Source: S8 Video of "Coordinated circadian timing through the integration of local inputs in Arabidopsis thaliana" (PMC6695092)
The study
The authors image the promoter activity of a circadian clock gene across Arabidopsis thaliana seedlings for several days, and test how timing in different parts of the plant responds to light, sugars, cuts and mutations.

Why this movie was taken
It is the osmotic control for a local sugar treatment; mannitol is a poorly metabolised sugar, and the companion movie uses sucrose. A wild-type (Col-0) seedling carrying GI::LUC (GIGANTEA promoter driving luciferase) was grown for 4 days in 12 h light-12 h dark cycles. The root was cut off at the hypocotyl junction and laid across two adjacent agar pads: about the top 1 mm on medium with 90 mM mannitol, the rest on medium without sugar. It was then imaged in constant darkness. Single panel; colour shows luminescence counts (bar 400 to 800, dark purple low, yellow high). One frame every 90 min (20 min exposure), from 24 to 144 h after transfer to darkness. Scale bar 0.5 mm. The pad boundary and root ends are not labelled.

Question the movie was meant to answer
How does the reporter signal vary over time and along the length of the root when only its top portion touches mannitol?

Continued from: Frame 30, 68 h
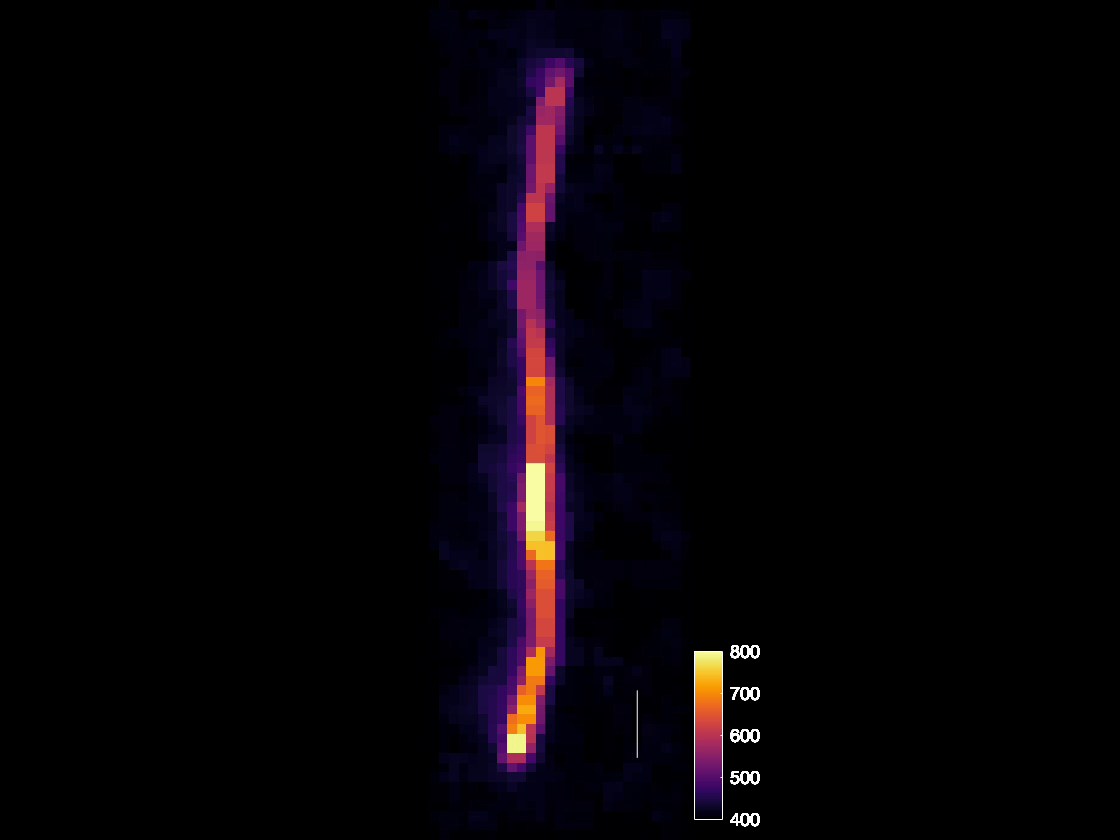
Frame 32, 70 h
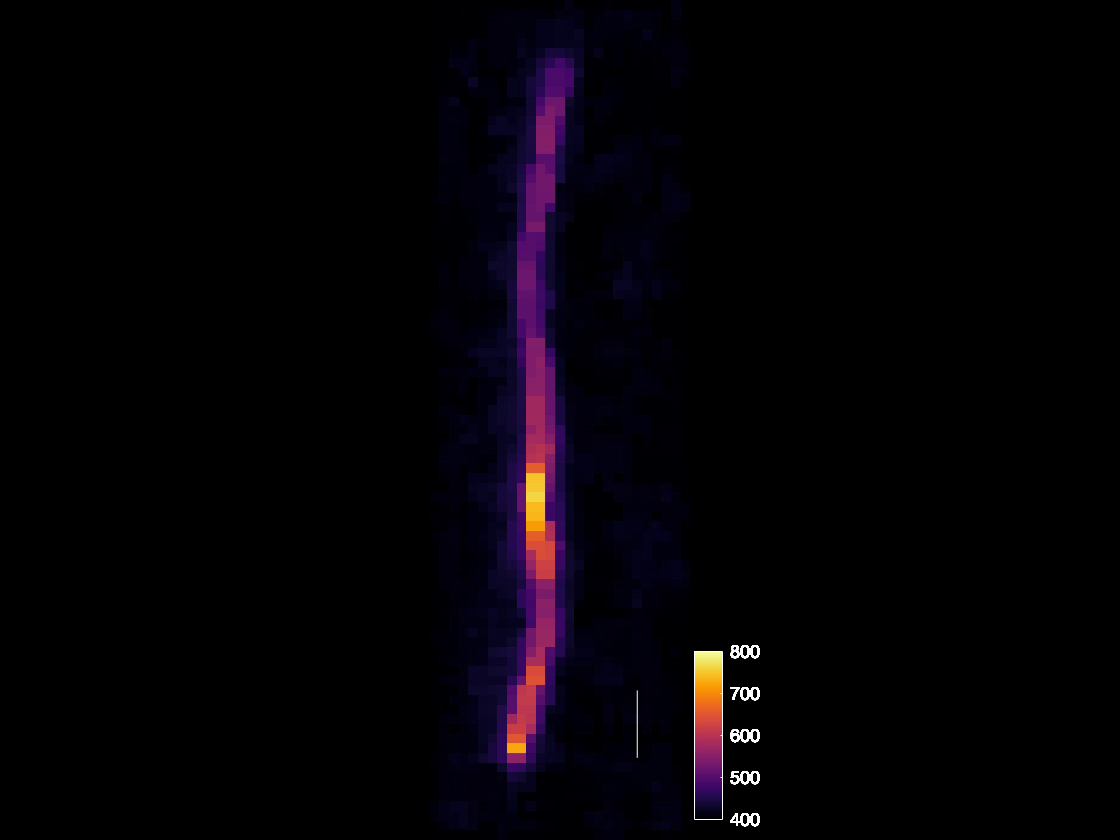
Root cells continue the second GIGANTEA fall everywhere, and by 70 h no region remains at the ceiling, as expected if evening repressors still hold the promoter down while existing luciferase activity decays. Shootward middle-root cells lose most of their signal by 69 h, then level near 550-580 counts. The stretch behind the tip drops from about 640 to 550-580, so the slowing I noted there at 68 h was only a pause, not an approach to trough.

The middle patch leaves the ceiling only after 69 h and still holds about 740-770, whereas the tip core has already left it and falls to about 720. This reverses the order of the first decline, when cells just behind the tip stayed saturated longest. A later phase, higher second-cycle expression, or both could explain it; the next trough and rise should tell.

The presumed mannitol millimetre falls to about 490-550, converging with its neighbours near 510. Osmotic stress therefore leaves the decline intact, with no boundary visible between treated and untreated cells.

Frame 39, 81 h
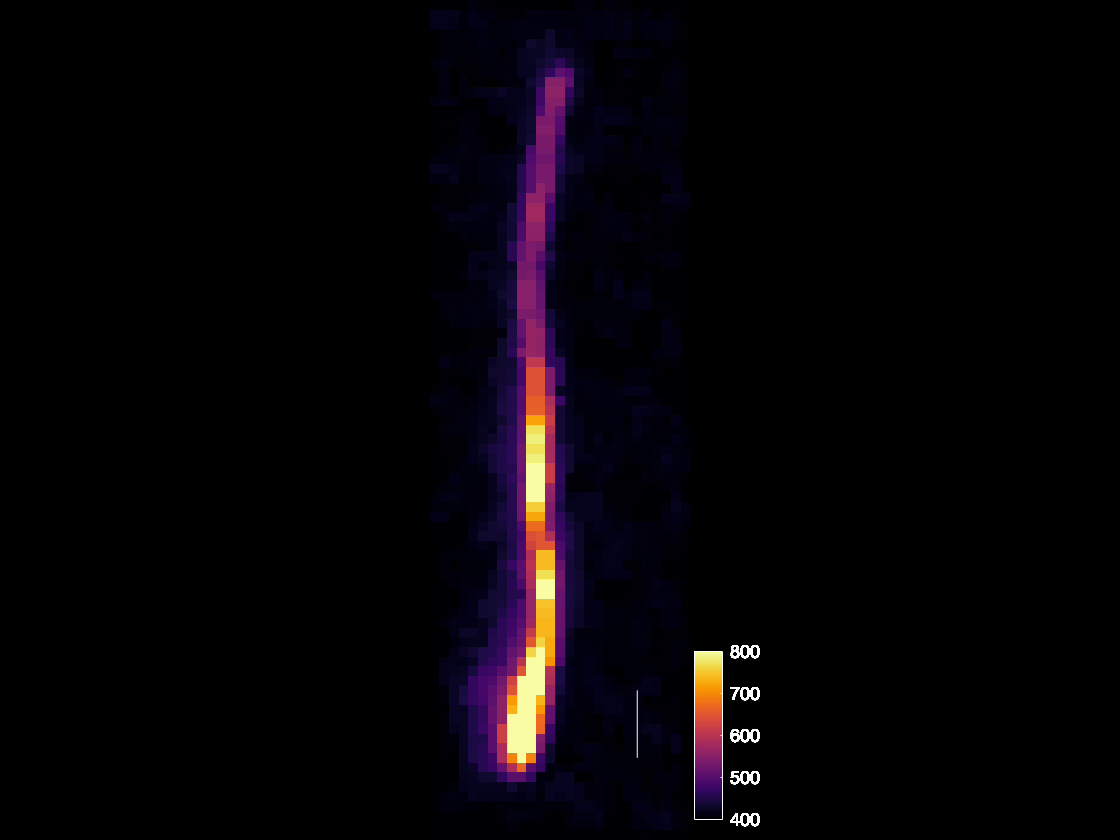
Root cells pass their second GIGANTEA trough and begin a third rise, roughly 26 h after the last turn, so these clocks keep cycling without shoot or light. The turn is staggered. The tip core bottoms near 680-690 counts around 72-74 h, turns up by 75 h and, with cells just behind it, reaches the ceiling by 78 h. Light scattered beside it keeps growing to 81 h, so activity there is still climbing beyond the scale.

The stretch behind the tip follows, from about 530 to 580 by 78 h and 740 by 81 h. The middle patch is still falling at 75 h, stays near its low at 78 h, then saturates by 81 h. Its later trough supports later phase as one reason it stayed bright at 70 h, although its higher trough suggests stronger expression too. Graded local phases, perhaps coupled, fit this order.

The presumed mannitol millimetre bottoms near 470-500 around 75-78 h and reaches about 540-570, turning with adjoining untreated cells. Mannitol again shows no obvious phase effect.

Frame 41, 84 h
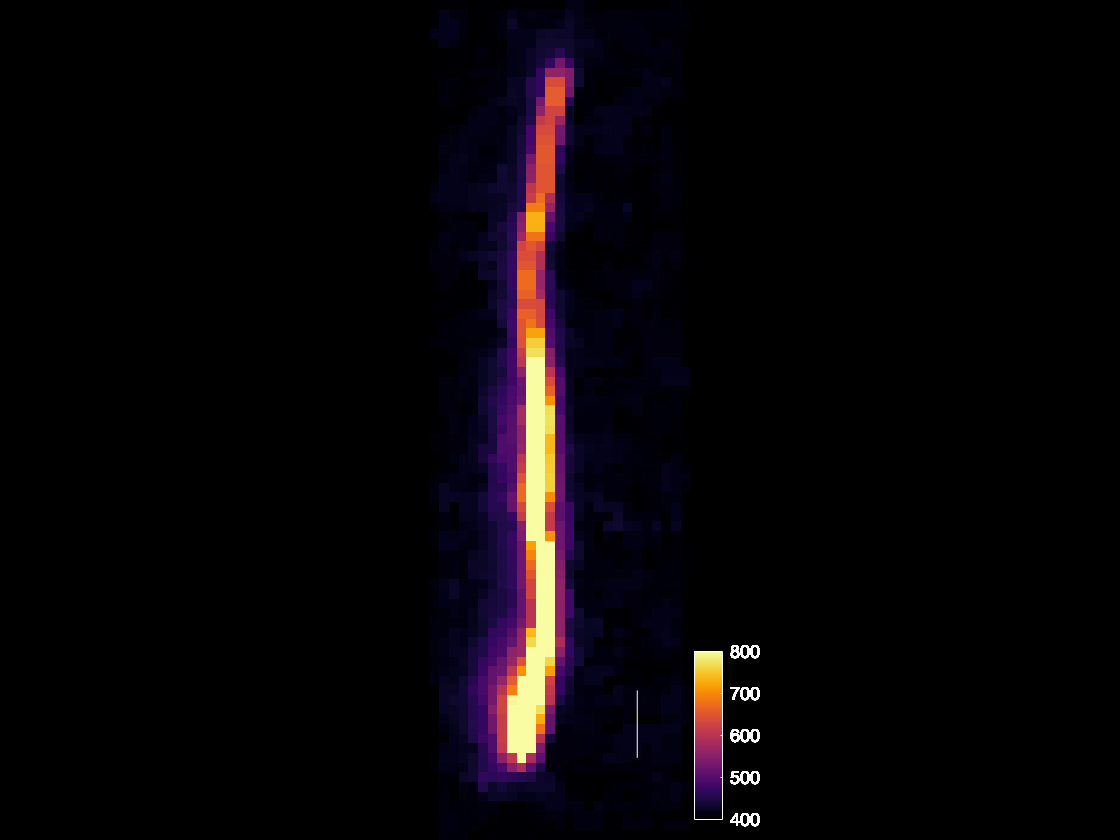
Root cells are driving the third GIGANTEA rise toward its crest, presumably because the promoter is again freed from CCA1/LHY repression. The stretch behind the tip and the middle root reach the ceiling by 82 h, and the gap between them fills by 84 h, leaving about 3 mm saturated. Light scattered beside the tip zone stops growing at about 82-83 h and may be starting to shrink, so the tip is at its crest while the shootward cells still climb.

The saturated domain's shootward edge moves from about 2.9 mm from the cut end at 81 h to 2.4 mm by 82 h and 2.2 mm by 84 h, slowing as it enters dimmer cells. Such slowing is expected if those cells have lower amplitude, and does not by itself show a front being stopped.

The presumed mannitol millimetre climbs from about 540 counts to 650, and the adjoining cells do much the same. A brighter patch of about 740 lies near the expected pad boundary, but nearby cells were also bright at 57 h, so it may reflect local expression. Both regions are dimmer than at 57 h, through later timing or damping, but not in treated cells alone.

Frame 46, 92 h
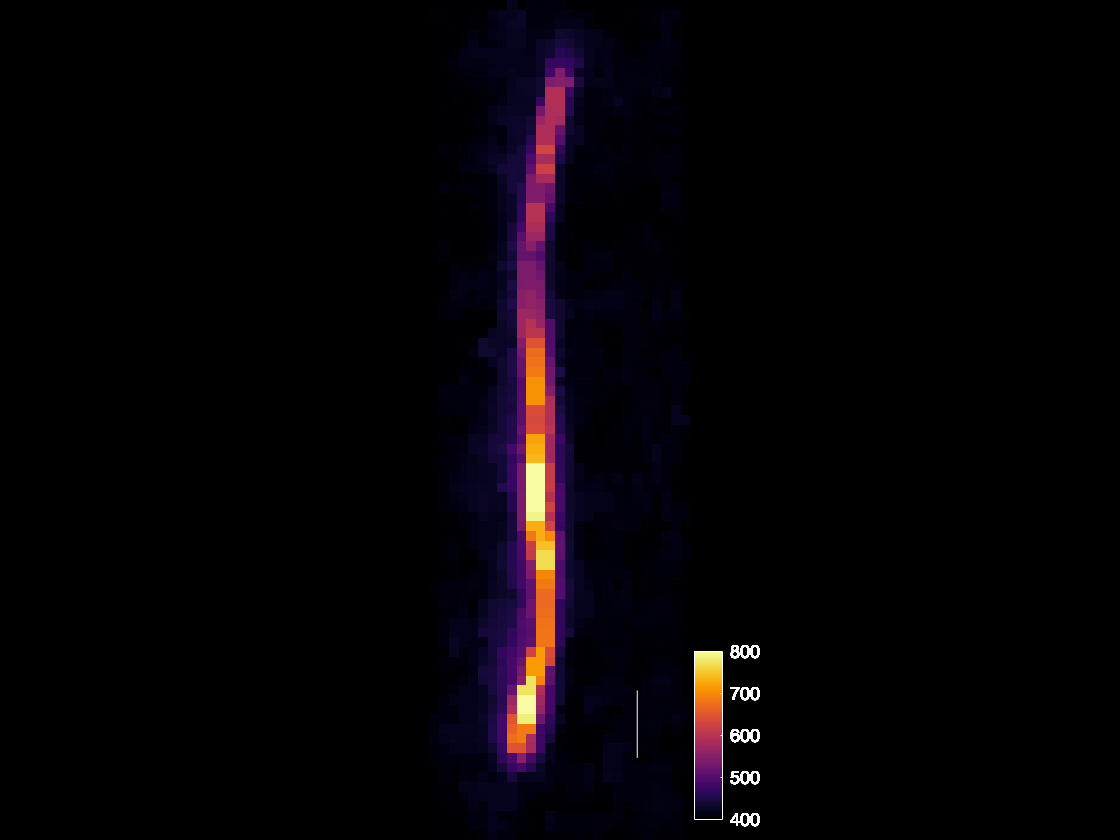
Root cells complete their third GIGANTEA crest and enter the third fall, so the clocks keep cycling without shoot or light, but no longer at one pace. Light scattered beside the saturated tip zone, strongest at about 82-83 h, shrinks throughout this interval, while shootward cells keep rising to 86-87 h. The tip lead has grown to about 4 h, from about 2.5 h last cycle: the tip took about 25 h per cycle and the presumed cut end about 27 h. A faster root-tip clock is known from other Arabidopsis work, where it helps generate waves running up the root (PMC5988422). The decline steepens after 88 h, probably as evening repressors close the promoter.

The outermost tip cells leave the ceiling by 90 h and reach 640-680 counts by 92 h. A short tip segment just behind them and a middle patch remain saturated, so expression level as well as phase shapes the order.

The presumed mannitol millimetre crests near 680-740, alongside its neighbours, then falls to about 580; they reach 540-560. Both reached the ceiling last cycle, so their dimness at 84 h was partly later timing, but also lower amplitude. Because untreated cells share it, mannitol need not be the cause.

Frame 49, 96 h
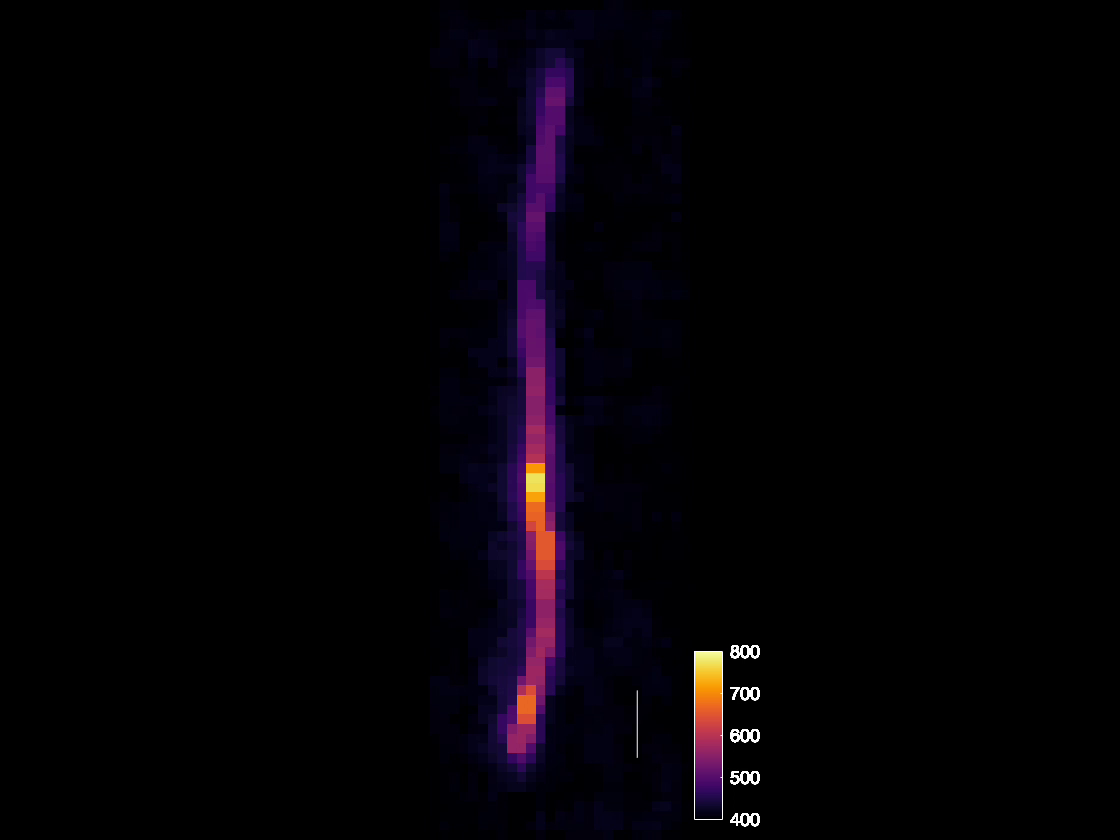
Root cells are well into the third GIGANTEA fall, and by 94 h none remain at the ceiling, probably because evening repressors hold the promoter down while luciferase activity decays. Most of the loss comes before 94 h, and then the decline slows. Shootward middle-root cells go from about 690 counts to 580, then 550, and the stretch behind the tip from 670-700 to about 600, then 560-590.

The tip is not one unit. Its outermost cells, which began falling first, are already down to about 560-590 at 96 h and are the first to slow, whereas cells 0.2-0.3 mm behind them left the ceiling only at about 93 h and still hold about 650-660. That is the order expected if the phase lead is greatest at the very end. The middle patch stays saturated to 93 h and still holds about 770 at 96 h. This repeats the order and level seen near 70 h, about 26 h earlier, so slightly later phase plus stronger local expression looks like a stable property of those cells.

The presumed mannitol millimetre falls from about 580 to 500-510, and untreated neighbours from about 560 to 490. They decline together, so mannitol again causes no obvious phase shift.

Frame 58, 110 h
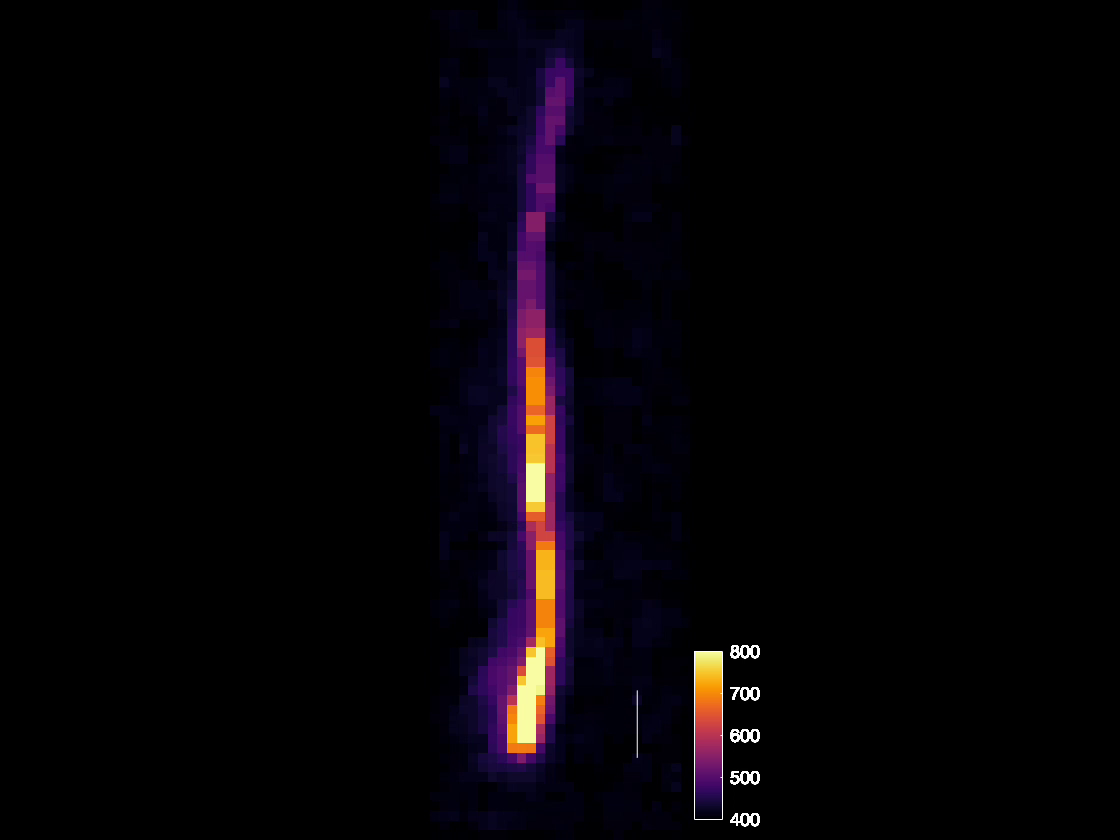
Root cells turn through their third GIGANTEA trough into a fourth rise, so the excised root's clocks still cycle without shoot or light, but the tip is now well ahead. The outermost tip cells turn first, at about 97 h, climb to 740 by 102 h and saturate by about 104 h, while those just behind them still fall, from about 660 to near 600, before joining the rise. The bright zone then extends shootward, and by 108-110 h the outermost cells have already passed their crest and started down, while most of the root is still climbing. The stretch behind the tip stays near 500 until 102 h, and the middle patch, low at about 550-570 through 105 h, reaches the ceiling by 110 h. A faster clock at the tip, loosely coupled to slower cells behind it, would produce this shootward wave.

Far less is saturated than at 84 h, one cycle earlier. Damping, later timing, or both could explain this; carbon or luciferin depletion may contribute. The presumed mannitol millimetre bottoms near 460-470 around 102-105 h and regains only about 505, close to the 525 of its untreated neighbours, again giving no clear mannitol-specific shift.

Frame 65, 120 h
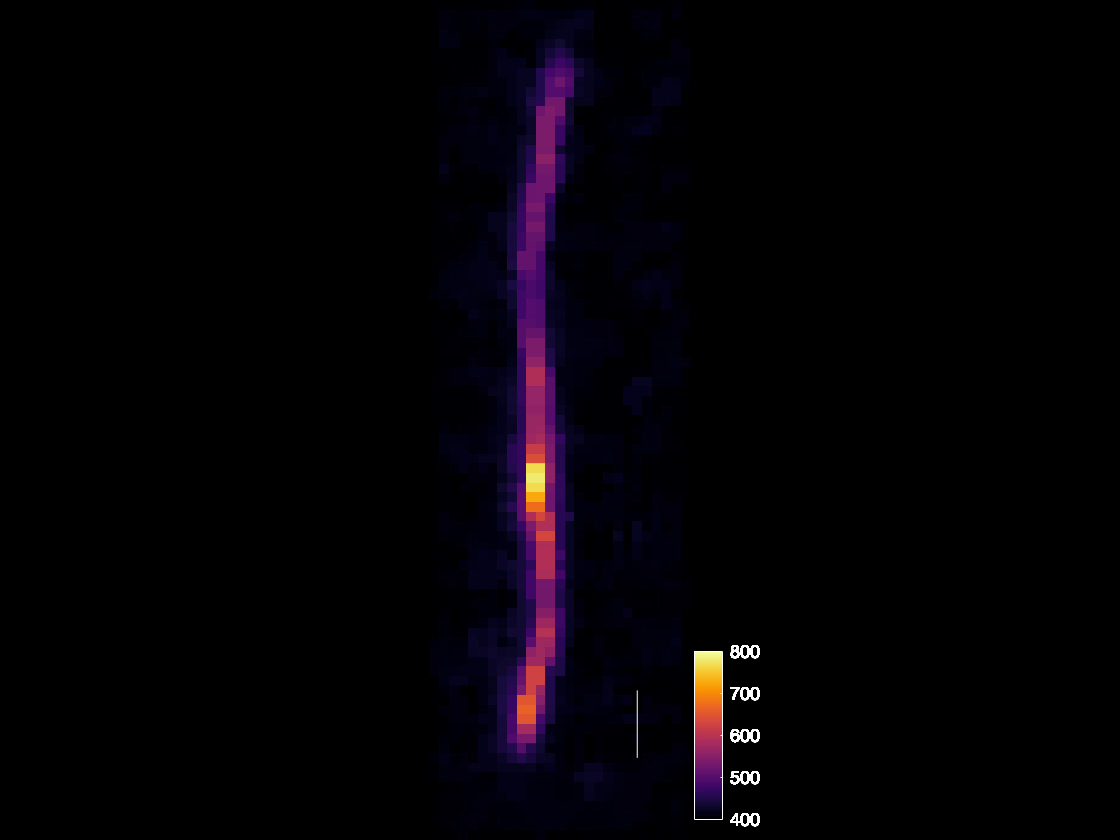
Most root cells crest in their fourth GIGANTEA cycle and enter the fourth fall, still without shoot or light, but strung out along the root. The outermost tip cells crested at about 105-107 h and fade throughout the interval; the stretch behind the tip crests at about 112 h, the middle root at about 113 h and the presumed mannitol end at about 115 h. The tip lead over the cut end is now about 8 h, double that of the previous cycle, because the tip took about 24-25 h and the cut end about 28 h. This is the growing, shootward delay expected from a fast tip clock feeding into slower cells, rather than a fixed offset. Loss is general after 116 h, probably as evening repressors close the promoter: the stretch behind the tip falls from about 770 counts to 620 by 117 h, then to 560.

The middle patch stays saturated to 118 h and still holds about 770, a third repeat of its late, strong expression.

The presumed mannitol end crests at only about 600-620, against 680-740 last cycle, and its neighbours are similarly low, so damping contributes to the dimness at 110 h. It runs about 1 h behind the adjoining untreated millimetre, but that millimetre is itself nearly 1 h behind the next, so the lag is graded and not a step at the mannitol boundary.

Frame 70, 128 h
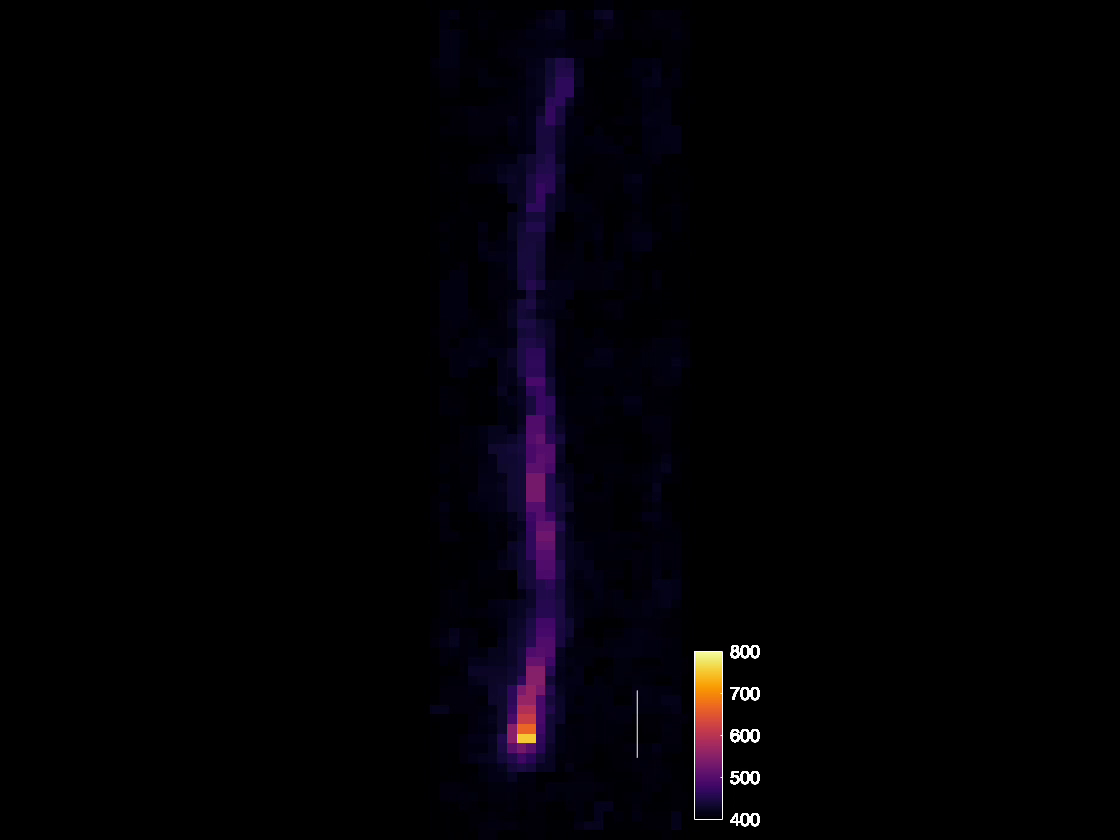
Root cells at the tip turn through their fourth GIGANTEA trough into a fifth rise, while those farther shootward are still falling. The outermost tip cells are already near their low, about 520-560 counts, at 120 h and climb from then on, roughly 24 h after their previous turn. Cells 0.1-0.2 mm behind them fall from about 650 counts to 575 by 123-124 h before rising, and the brightest tip cells reach about 750 by 128 h. Cells a few tenths of a millimetre further back remain near 550. Promoter release as CCA1/LHY fall probably starts at the end of the root and is repeated successively later in cells behind it.

The middle patch falls from about 780 to 530 without turning, again later than the tip. It is already below its previous low of about 550. Desynchronised cells alone would raise troughs as they lowered crests, so falling reporter output, perhaps from carbon or luciferin depletion, probably contributes to the damping.

The presumed mannitol millimetre declines to about 450-470, and untreated neighbours to about 440. Their shared dimming again points away from a mannitol-specific cause, and the treated end is no weaker.

